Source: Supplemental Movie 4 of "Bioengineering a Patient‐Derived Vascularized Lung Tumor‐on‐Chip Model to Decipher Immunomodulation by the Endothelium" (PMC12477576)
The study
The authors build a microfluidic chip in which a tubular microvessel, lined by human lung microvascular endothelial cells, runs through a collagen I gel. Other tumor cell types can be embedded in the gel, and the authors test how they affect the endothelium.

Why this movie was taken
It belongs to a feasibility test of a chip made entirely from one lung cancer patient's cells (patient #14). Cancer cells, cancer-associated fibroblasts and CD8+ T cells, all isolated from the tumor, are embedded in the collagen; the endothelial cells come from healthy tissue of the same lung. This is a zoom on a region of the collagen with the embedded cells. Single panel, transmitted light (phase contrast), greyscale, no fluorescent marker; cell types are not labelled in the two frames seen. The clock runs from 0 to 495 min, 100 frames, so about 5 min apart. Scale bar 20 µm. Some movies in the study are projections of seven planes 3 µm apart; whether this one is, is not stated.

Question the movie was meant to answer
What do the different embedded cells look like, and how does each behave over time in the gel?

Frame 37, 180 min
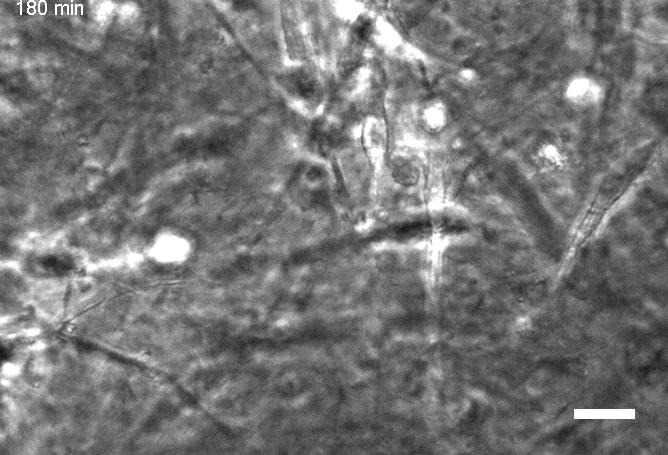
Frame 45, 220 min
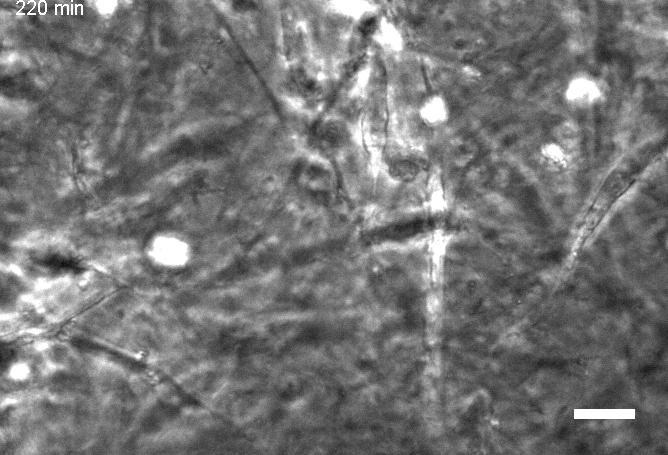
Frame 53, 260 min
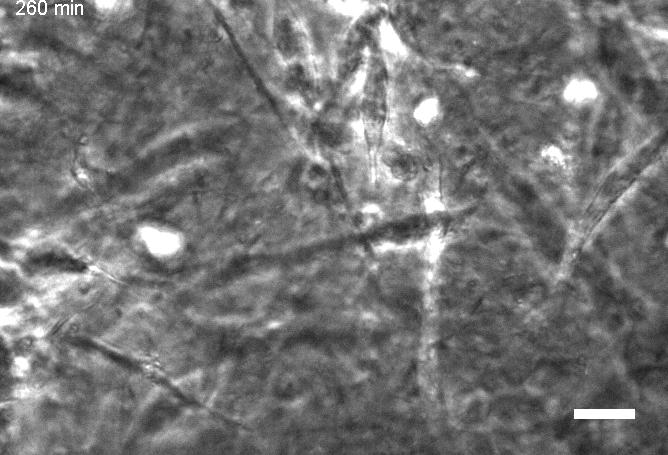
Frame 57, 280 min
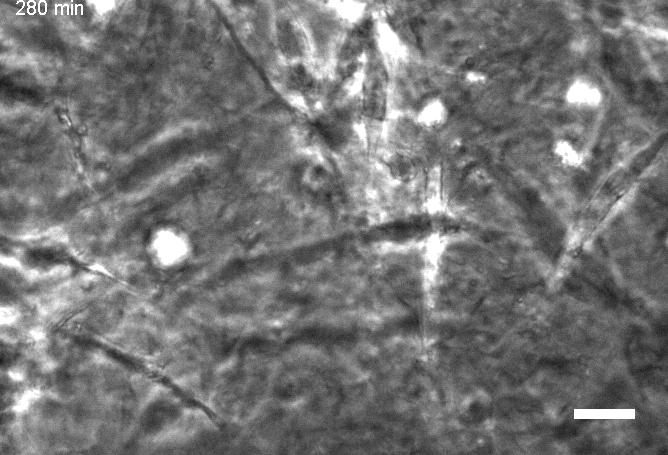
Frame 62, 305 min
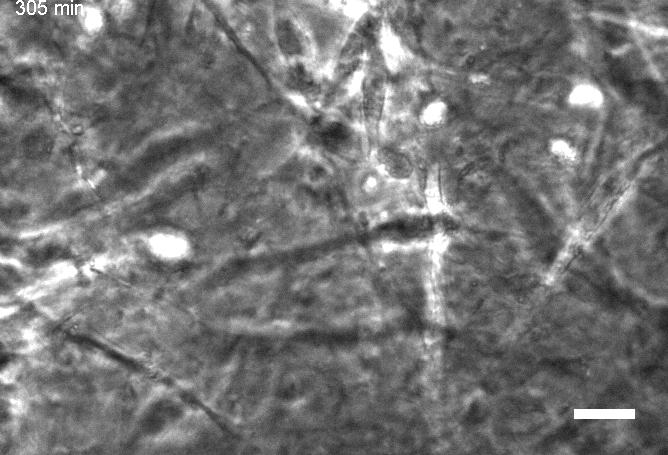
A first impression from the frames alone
A compact cell starts changing shape only after its stalk to a neighbour is lost. Seen: for about 195 min the cell is round, still and bridged to the dark cell. The stalk fades from about 200 min. The first point appears at about 235 min, a lobe with a 4 µm shift by 260 min, and shape changes then recur to the end. Inference: losing an adhesive or tensile tether may free the cortex to polarise. This would fit a cancer cell released by a CAF, a T cell leaving a long contact, or late cortical rounding after process retraction in one cell. The 30-40 min lag and single case make coincidence plausible.

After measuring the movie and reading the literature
One cell changes shape after nearby band fades
In a gel of lung tumour cells, one rounded cell that the authors label a cancer cell kept nearly the same shape for hours, then began pushing out points about 40 minutes after a bright band beside it faded, but with one such event nobody can say whether losing the band caused the change.

The cause cannot be tested in this movie: there is one event, no cut, no label and no raw z-planes. What can be checked is the sequence, and it holds in 1 of 1 cells.

A bright rounded cell, arrowed as a cancer cell in Figure 6B, lies beside a bright band leading to a dark elongated neighbour, perhaps a CAF. The band loses continuity at about 190-205 min. The cell's outline, measured away from the band with rigid jitter removed, changes by about 0.15-0.20 µm per 5 min from 75 to 230 min and by 0.44 µm from 235 min, when the first point appears. Activity lasts to the end. Movie 3, which includes the same cell, gives the same step, 0.17 to 0.41 µm. The step is not seen at the highest threshold, and without jitter correction the rise is gradual from about 125 min; both weaken the exact 40 min delay.

Is the band a tether? There is no recoil away from it. The cell shifts about 1 µm toward it and back, and its far edge draws in slightly at the time of loss. Notches between cell and band in the first half hour suggest two objects. Tension release is therefore unlikely, though a quick small recoil would be missed at 5-min sampling.

Loss of a contact signal is harder to dismiss. I first thought that the band returned while the cell stayed active. Measured beside the moving cell it does not: 1 of 53 later frames regains a brightness of 200. Absence of the band thus accompanies the whole active period. Against a causal link, activity does not follow band brightness within that period (rho -0.02) and the onset is late.

Coincidence remains my first choice at about 45%, less than a firm conclusion. One other bright cell without a comparable stalk becomes more active at about 200 min (c1, 0.29 to 0.48 µm), showing that activity can rise without a seen detachment. But none of 5 followed objects makes a clean quiet-to-active switch at 235 min; two show large later rises that may be fading or clutter.

The paper says cancer cells are round and static with dynamic membranes. It shows this cell but does not report the band or the switch. The nearest work opened found that lung cancer cells migrate on fibroblast protrusions in collagen and lose invasiveness on leaving, the reverse of release. What is left as new is one uncaused, unlabelled example. Labelled cells, z-stacks, sham-controlled cuts and many natural separations compared with attached cells would settle it.

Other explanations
1. Loss of an adhesive or signalling contact permits protrusion (about 20%). For: order; the band stays away from the moving cell. Against: 40 min delay; n = 1; published work has fibroblast protrusions promoting, not restraining, migration.
2. Release of a tensile tether (about 7%). Against: no recoil away from the band; the centroid stays within about 0.9 µm at 165-190 min and moves about 1 µm toward the band by 200 min, returning by 220. For: the right edge draws in from about 7.4 to 6.7 µm at 190-205 min, so something may change at the loss, though in the unexpected direction. A small fast recoil between 5-min frames would be missed.
3. One cell retracts its own process and repolarises (about 13%). For: early outline joins the band; the right edge and centroid shift. Against: early notches, dimming in place, body area falls from about 114 to 88-91 µm2 instead of rising.
4. Focus or projection change (about 5% for the shape switch; likely part of the band fading). Methods allow 7-plane sum or average projections but not stated for this movie. Against for shape: distinct lobes, also in Movie 3.
5. Touch by a T cell (about 3%). The authors first mark their tracked T cell at 280 min, after onset; no clear arriving body at 225-235 min, but cells are unlabelled.
Undecided: about 7%.

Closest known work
PMC6342997 (passages opened), nearest: cancer cells including lung A549 adhere to and migrate on long fibroblast protrusions in collagen, and greatly lose invasive potential on leaving. Same contact and gel; labelled lines; effect in the opposite direction. Left as new: one unlabelled primary cell becoming protrusive after a band beside it fades.
PMC6589087 (passages opened): contact inhibition and Eph/ERK repulsion between cell types, in 2D culture.
PMC4900667 (passages opened): membrane tension limits actin assembly in neutrophils; a possible principle.
PMC6863396 (passages opened): membrane tension and rear retraction in 3D; relevant to rival 3.
PMC12491157 (passages opened): chip protocol, no matching event in passages read.
PMC12477576: source paper, opened.
Nine title/abstract searches found no report of this sequence; open papers only.

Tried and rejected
My first version argued that the band returns while activity rises (fixed strip: rho 0.15 after 300 min). This is withdrawn: the strip was fixed while the cell moved about 10 µm away after 400 min, and beside the moving cell the band regained 200 in only 1 of 53 frames.
The claim that other cells vary just as much was also too strong: 0 of 5 followed control objects shows a clean matching switch. c2, c3, c6 and c7 were set aside for clutter, object loss or tracking jumps; c10 and c11 were never segmented; c8 was re-seeded.
Early area and aspect ratio were rejected because the outline merges with the band. Splices were not found. Movie 1, a fixed stained vessel, was not opened.

